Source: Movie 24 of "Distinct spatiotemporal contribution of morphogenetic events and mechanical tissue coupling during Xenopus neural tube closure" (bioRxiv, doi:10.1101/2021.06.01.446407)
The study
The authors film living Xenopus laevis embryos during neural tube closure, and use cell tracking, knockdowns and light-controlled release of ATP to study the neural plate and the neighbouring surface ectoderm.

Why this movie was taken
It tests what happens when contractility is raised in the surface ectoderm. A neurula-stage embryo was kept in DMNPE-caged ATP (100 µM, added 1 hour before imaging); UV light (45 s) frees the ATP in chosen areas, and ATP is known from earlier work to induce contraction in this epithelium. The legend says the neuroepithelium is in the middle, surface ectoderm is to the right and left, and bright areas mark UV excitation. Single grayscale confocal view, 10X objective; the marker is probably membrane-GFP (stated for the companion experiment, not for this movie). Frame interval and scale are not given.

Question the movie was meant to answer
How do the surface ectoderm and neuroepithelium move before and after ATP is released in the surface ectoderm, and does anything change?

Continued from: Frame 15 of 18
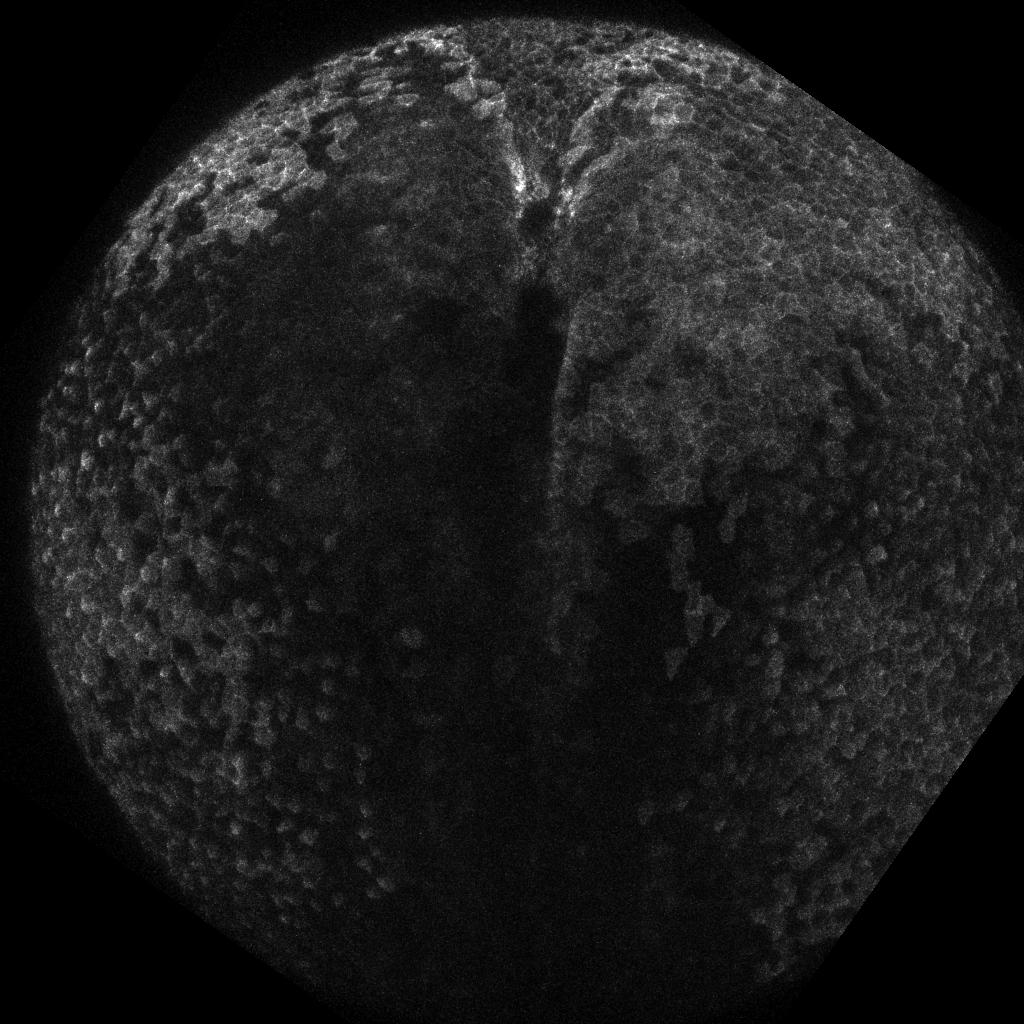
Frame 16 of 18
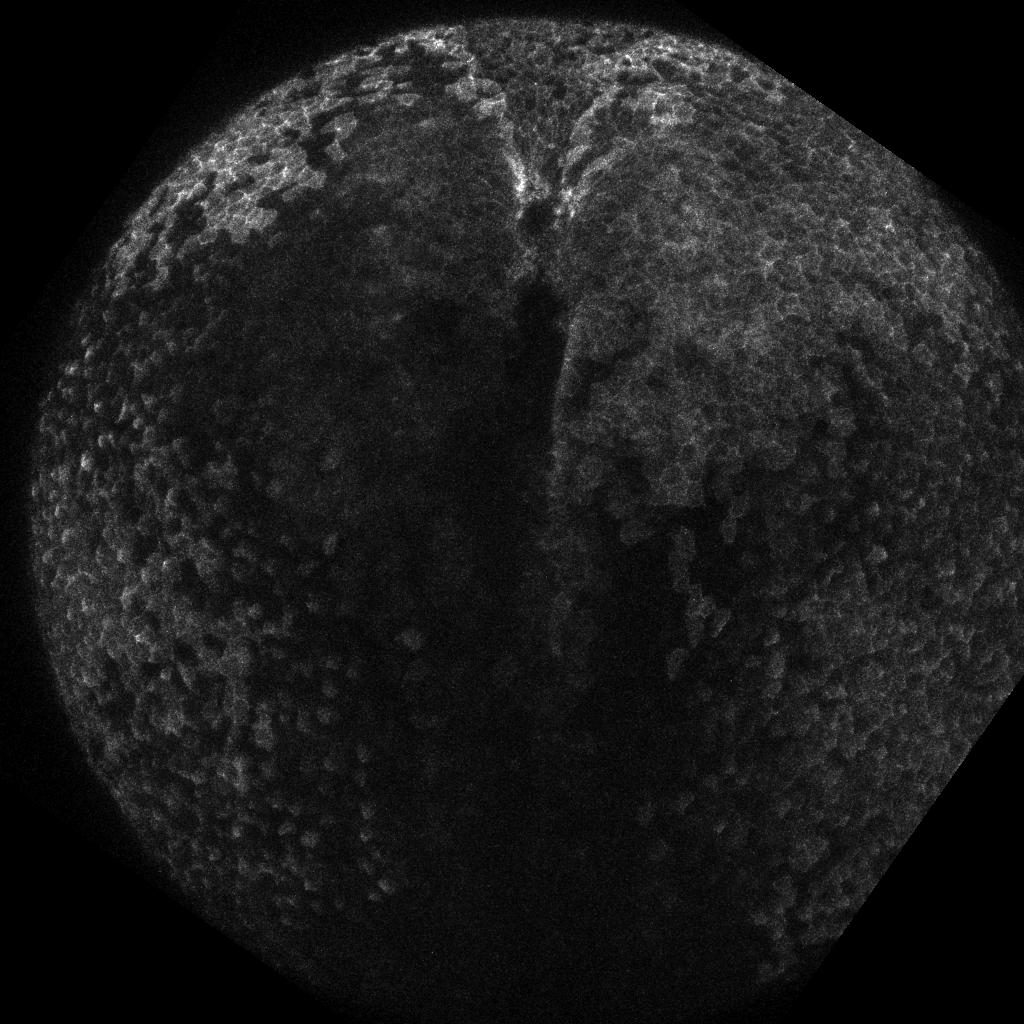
The retraction of the ectoderm is running down. The exposed flanks still part, but by only about 0.5% of their separation, roughly a third of the last step, and almost all of this comes from one side. Their tailward slip has nearly stopped at the level of the patches, while the trunk ectoderm farther back is still moving tailward more slowly and has begun to close on the midline again.

A fading pull fits a transient contraction that is relaxing, or a sheet reaching a new balance between ectodermal tension and the pull of the plate. The upper folds narrow the opening a little further, so the neuroepithelium there keeps closing even as the ectoderm beside the lower folds has lost its medial movement. The folds at the base of the V hardly change their spacing, as since ATP release; they are already close together, so a stall there is suggestive and not proof of resistance. The flank furrow is unchanged.

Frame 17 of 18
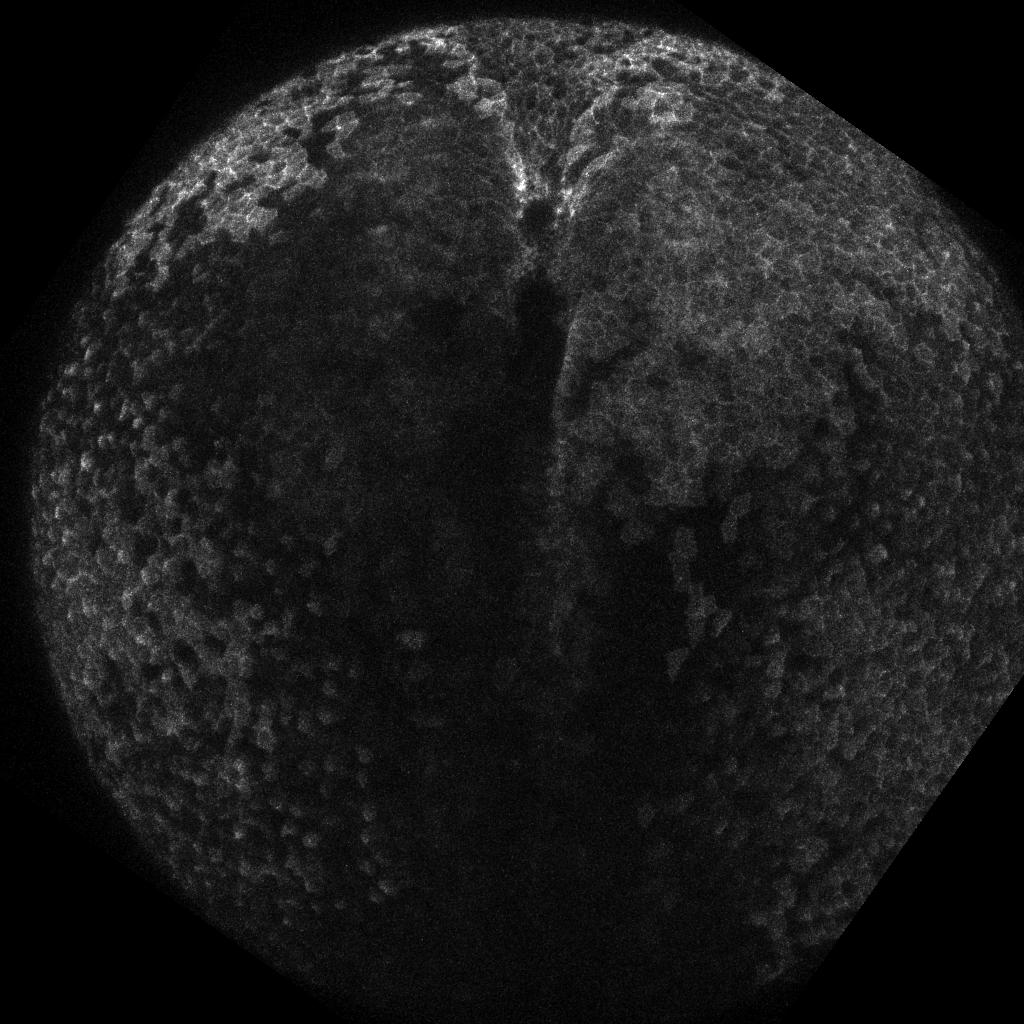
The ectoderm has turned back toward closure. Both flanks slide headward again, at about two-thirds of their baseline pace, and the two sides begin to approach each other, mainly because one flank moves medially while the other has stopped retreating. The approach is only about a quarter of the baseline rate, if the frame interval is constant. The trunk ectoderm farther back converges at about its earlier rate.

The order, retraction, slowing, then renewed movement, is what a temporary rise in ectodermal tension would produce: while it lasted the flanks were held or drawn back, and when it eased the plate's pull could win again. Cells adapting to ATP, or ATP being diluted and broken down, could each end it; the frames do not say which. The upper folds continue to narrow the opening, and the bridge of labelled tissue behind the V moves headward. The patches have not puckered.

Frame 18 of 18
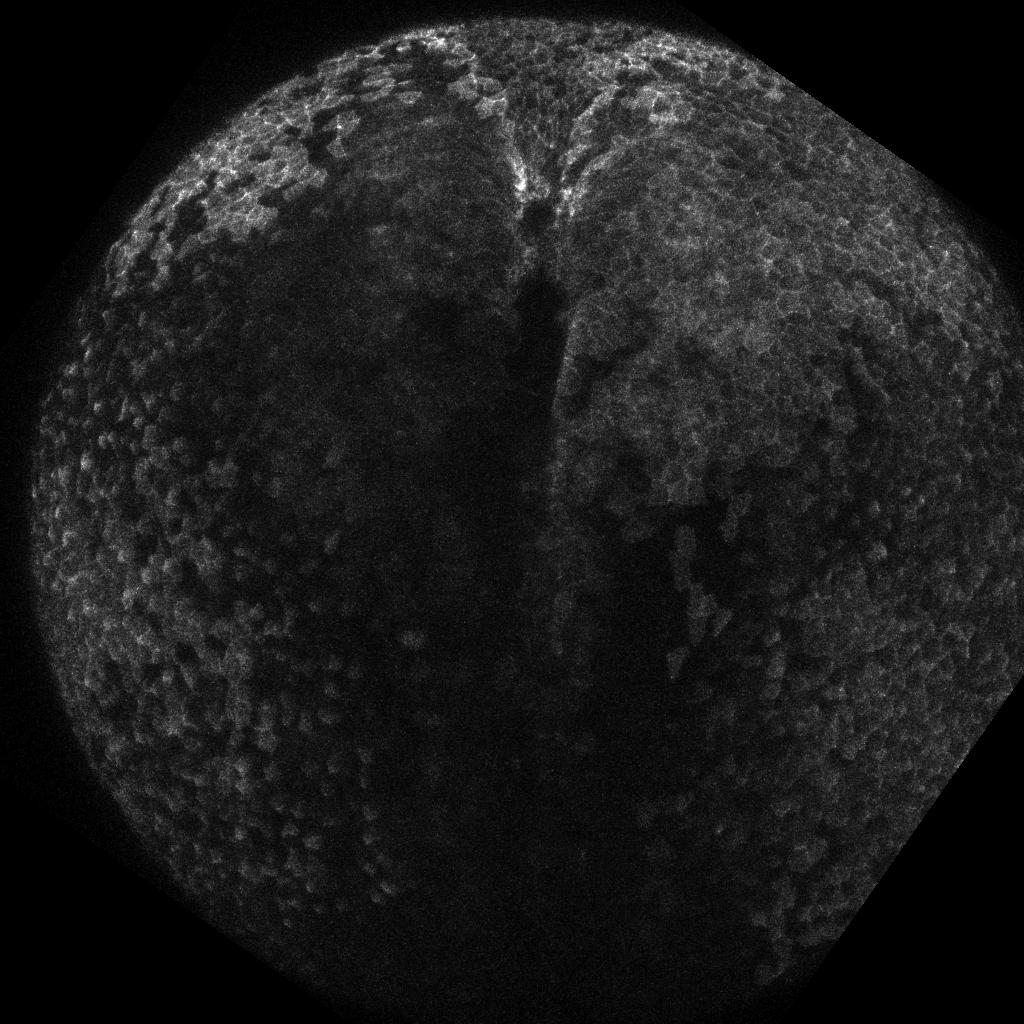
The ectoderm continues its partial recovery: both flanks slide headward again, and their inner parts come together by about 0.4% of their separation, still slower than before ATP release. The upper folds also draw closer, and the trunk flanks converge at about their baseline pace, so closure is going on at the end of the movie.

The net result is uneven. The flanks beside the base of the V finish about as far apart as in the first frame, because the retraction cancelled their earlier advance. The upper folds, by contrast, finish clearly nearer each other. The strips between the folds and the exposed patches remain longer than just before release, most clearly on one side, so recovery is incomplete. The exposed sheets are continuous, with no lasting pucker. The neuroepithelium can therefore keep narrowing the head opening while the neighbouring ectoderm is held back, at least for this short time.

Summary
In *Xenopus*, neuroepithelial cells converge and constrict their apices to bend the neural plate. The attached surface ectoderm can follow toward the midline or resist. Extracellular ATP makes this epithelium contract through the receptor P2Y2 and actomyosin (PMC12516192).

The frame interval is unknown, so times are frame numbers. In frames 1–5 closure was slow but steady: the folds beside the V, probably the head end, drew together, and the ectoderm on both flanks moved medially and headward, closing by about 3%. Frames 6–13 are a single repeated picture: the frame 5 tissue with two UV-bright ectodermal patches, one per flank. The first new view is frame 14. By then the exposed flanks had moved apart, and they did so further in frames 15 and, less, 16. In frames 17–18 they moved headward and slowly medially again. The upper folds kept approaching each other, and the trunk flanks ended closer together. All movements were a small fraction of a cell per step, and the sheets stayed continuous, without puckering.

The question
The movie shows a change. Before release, ectoderm and neuroepithelium converge together. After release in the ectoderm, the exposed flanks reverse, finishing about as far apart as in frame 1, then partly recover at roughly a quarter to a third of the earlier medial rate. The strip between fold and patch lengthens by about 9% on one flank and 3% on the other up to frame 16, as if the ectoderm pulls laterally on folds that resist. The neuroepithelium is not pulled open: the upper folds narrow at about their earlier pace, while the folds at the base of the V hardly change spacing.

Whole-embryo shift and rotation also occur but do not explain flanks moving in opposite directions. Raised ectodermal contractility fits the timing and place, but contraction is not itself seen: the patches did not shrink by frame 14. In the companion movie of ATP release in the neural plate, the exposed plate did shrink, by about 5% in the first new view. Contraction here may have passed during the unrecorded gap or lain farther out. This is one embryo, with no UV-only or caged-ATP-only control and an unknown gap, so ATP as the cause remains likely, not proven.

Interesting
1. The weakly labelled gap in the upper groove reaches closer to the base of the V by the end, and the labelled bridge between them moves headward and shortens, perhaps by a tenth or more. Closure could be advancing headward, or the groove deepening. The advance is clear, the shortening less so. Optical sections through the groove, with and without ATP, would test it.

2. Isolated labelled ectodermal cells beside the trunk form a chain roughly parallel to the body axis in every frame shown. A clone may have been spread by earlier intercalation or axis elongation. The arrangement is clear, but its cause is uncertain and mosaic inheritance could suffice. Lineage tracing from gastrulation would test it.

3. A short furrow marks one flank's ectoderm before and after ATP release. It could be a compression wrinkle or relief from underlying tissue. It is clearly persistent, but its cause is uncertain. Optical sections and laser cuts along and across it would help distinguish these.

